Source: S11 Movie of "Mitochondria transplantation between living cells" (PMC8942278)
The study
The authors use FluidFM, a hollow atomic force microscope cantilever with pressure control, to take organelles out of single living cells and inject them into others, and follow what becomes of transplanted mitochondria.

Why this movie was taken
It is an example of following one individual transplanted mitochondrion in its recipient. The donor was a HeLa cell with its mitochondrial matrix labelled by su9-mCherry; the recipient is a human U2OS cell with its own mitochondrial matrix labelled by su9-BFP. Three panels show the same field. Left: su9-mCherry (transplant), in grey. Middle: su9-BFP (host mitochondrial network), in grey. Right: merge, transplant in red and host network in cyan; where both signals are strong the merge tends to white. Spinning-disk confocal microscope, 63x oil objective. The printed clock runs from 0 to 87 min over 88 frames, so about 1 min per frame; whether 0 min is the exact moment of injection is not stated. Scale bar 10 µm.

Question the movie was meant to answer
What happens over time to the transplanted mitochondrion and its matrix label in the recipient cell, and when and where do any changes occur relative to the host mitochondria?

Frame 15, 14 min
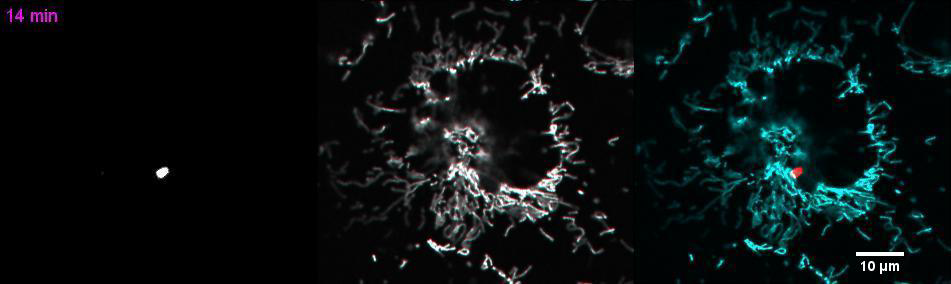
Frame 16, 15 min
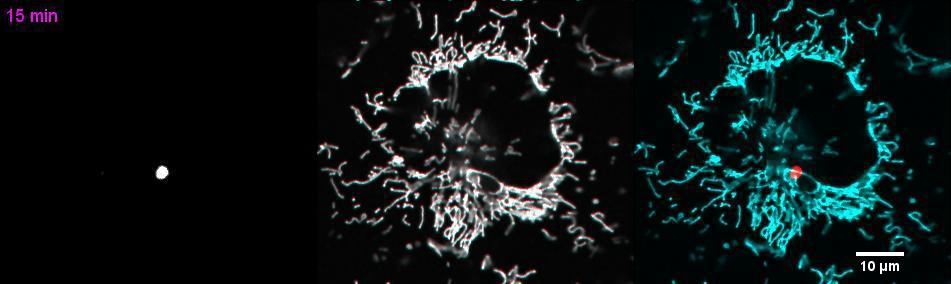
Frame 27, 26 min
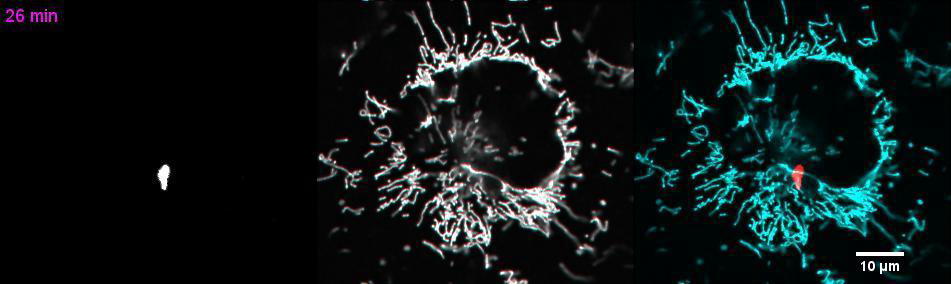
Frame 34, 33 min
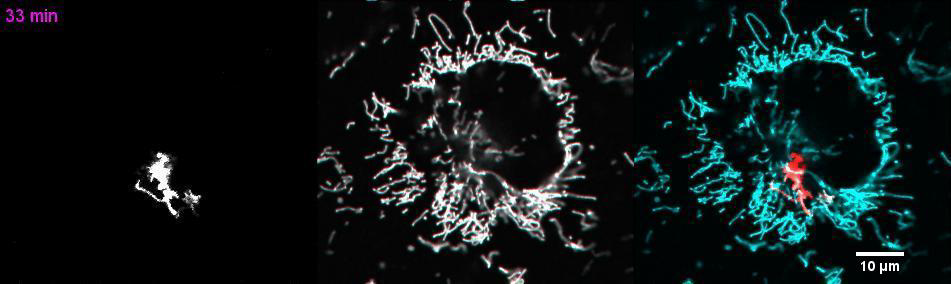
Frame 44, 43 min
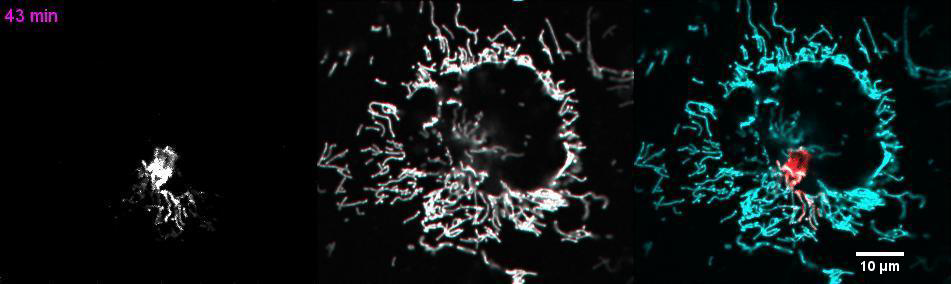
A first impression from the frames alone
After about 28 min without transfer, several transfer sites appear within about 5 min. Seen: until clock 28 min all detectable mCherry is in one body. At 29 min host tubules beyond both ends gain mCherry, and by 33 min a further mCherry thread runs into the network. Inference: if fusion were limited by chance encounters, single scattered events would be expected. A burst at separate places suggests the donor itself switched to a fusion-competent state, for example by regaining inner-membrane potential and fusion-active OPA1. Alternative: stretching simply brought several parts into contact with the host at once.

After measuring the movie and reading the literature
Label spread needs no switch in the donor
In the one cell filmed, a transplanted mitochondrion began to stretch at 23 minutes, when the authors place its first fusion, and its red label lay over nearby host tubules on two sides from 29 minutes, but the movie cannot tell whether the donor switched itself on or simply touched more of the host as it grew.

No test here can show or exclude a switch in the donor: there is one donor in one cell, one plane, one-minute frames, and no potential dye or OPA1 manipulation.

A round HeLa mitochondrion sits beside the nucleus of a U2OS cell. The first reader saw no transfer until 28 min, then several transfer sites within about five minutes, and proposed that the donor had become fusion-competent.

The spread is real. At 29 min new red signal appears at the upper left and lower right, on pixels where host label averages 129, against 65 for the mask rotated about the body (0 of 21 rotations matched). Focus is steady. A stricter test, moving each piece to places of similar host density, gives p = 0.065 and 0.057, so matching each piece to host tubules is suggestive rather than secure; the 30-min lower extension gives 0.33.

The quiet 28 minutes are in doubt. The donor lengthened at 23 min, area rising 40% and long axis from 16 to 24 pixels. The new tail lies on host-bright pixels, though this falls short of significance (p = 0.075) and the growth at 27-28 min lies off host label. The upper tip stayed poor in host label to 28 min. The pixels alone therefore allow fusion at 23 min or only stretching until 29. The authors date initial fusion to 23 min, followed by rapid spread, and in keratinocytes saw spheres become tubules only with fusion. Fig 3L shows the elongated donor at 23 min. Saturation and clipping hide any dilute earlier transfer.

The sites are not clearly independent. At 29 min the red is one component at low threshold, and at 28 min a protrusion poor in host label pointed at the cluster that filled next. Under a constant rate the reader's events are unusually clustered (P = 0.0032); if rate scales with labelled area or perimeter they are not (0.08, 0.10). Those are hand-picked, dependent events, so neither figure decides. Against a pure contact account, a host tubule crossed the body in projection long before visible transfer.

Transplants from depolarised donors still fused in 14 of 22 cells, weak evidence since potential may recover. Quick successive fusions are ordinary in native mitochondria, and neighbouring surface favours fusion, although so does compact shape.

My reading, about 65%, is stretching and fusion followed by ordinary spread, essentially what the paper reports. The switch keeps about 15%.

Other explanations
A. Donor becomes fusion-competent (potential, OPA1): about 15%. For: long quiet wait despite projected contact; constant-hazard P = 0.0032; a potential threshold for mitochondrial interconnection exists (PMC5346411). Against: no measurement of potential or OPA1 here; shape changes begin at 23 min; transplants from CCCP-treated donors fused in 14 of 22 HEKa cells, against 12 fused plus 6 fused and degraded of 22 untreated. That is weak, since the authors allow quick recovery of potential; and adding mixed outcomes CCCP is lower (14 against 18). Networks reconnected 3.5 h after CCCP removal without L-OPA1 restored.
B. One fusion site feeding both ends through existing host tubules (a version of the best explanation, not exclusive of it): about 35%. For: one component at 29 min at low threshold; host tubule crossing the body. Against: the lower-right piece is met by the donor's own protrusion. 1-min single-plane frames cannot decide.
C. Stretching with no fusion before 29 min (the 29-min version of the best explanation): about 30% overall. For: 27-28 min growth off host label, 23-min tail not significant, upper tip BFP-poor. Against: authors' dating; tail on host-bright pixels at 23 min.
D. Focus, drift or display artefact producing the spread: under 3%; sharpness steady at 23-34 min. Clipping does distort when transfer becomes visible.

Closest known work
Nearest: PMC8942278 (opened, source): same cell, fusion at 23 min, then rapid spread. What is left as new is only the minute-scale description of several places gaining label at 29-33 min, in one cell.
PMC3359327 (opened, passages): fusion followed by fusion was 17% of sequential patterns in HeLa, with an example pair at 15 and 60 s. Same: repeated fusion in quick succession is ordinary. Differs: native mitochondria.
PMC3986258 (opened, passages): fusion likelihood rises with nearness and amount of neighbouring surface; compact shape also predicts fusion, which goes against my contact-by-stretching view for a round donor. Differs: native mitochondria.
PMC13079940 (opened, passages): theory and parameters for spreading by encounter, fusion and diffusion. Differs: no transplant.
PMC5346411 (opened, passages): potential threshold and L-OPA1; reconnection after CCCP without restored L-OPA1. Differs: no single-donor timing.
PMC5762872 (opened, passages): uncoupled mitochondria become globular within about 10 min; a round donor could mean low potential, though extraction itself also makes spheres.
PMC5727261 (opened, passages): endocytosed mitochondria fuse with host network, at 0.5-4 h. Differs: route, fixed time points.
PMC3981180 (not opened; abstract only): OPA1 loss reduces matrix paGFP propagation.

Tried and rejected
Dating fusion by host BFP entering the donor: uninformative, since a host tubule overlies the body.
Matching the tail to one host tubule row by row: mixed.
Calling 27 min a transfer event, as I first did: dropped, because the new pixels are not on host label.
Claiming the pixels prove transfer at 23 min: dropped, density-matched p = 0.075.
Focus loss as cause: rejected for 23-34 min; it does alter the spot at 1-8 and 14 min.
S12 as replicate of timing: too coarse.
Constant-rate clustering test: nominally significant, unsafe for hand-picked, dependent events.

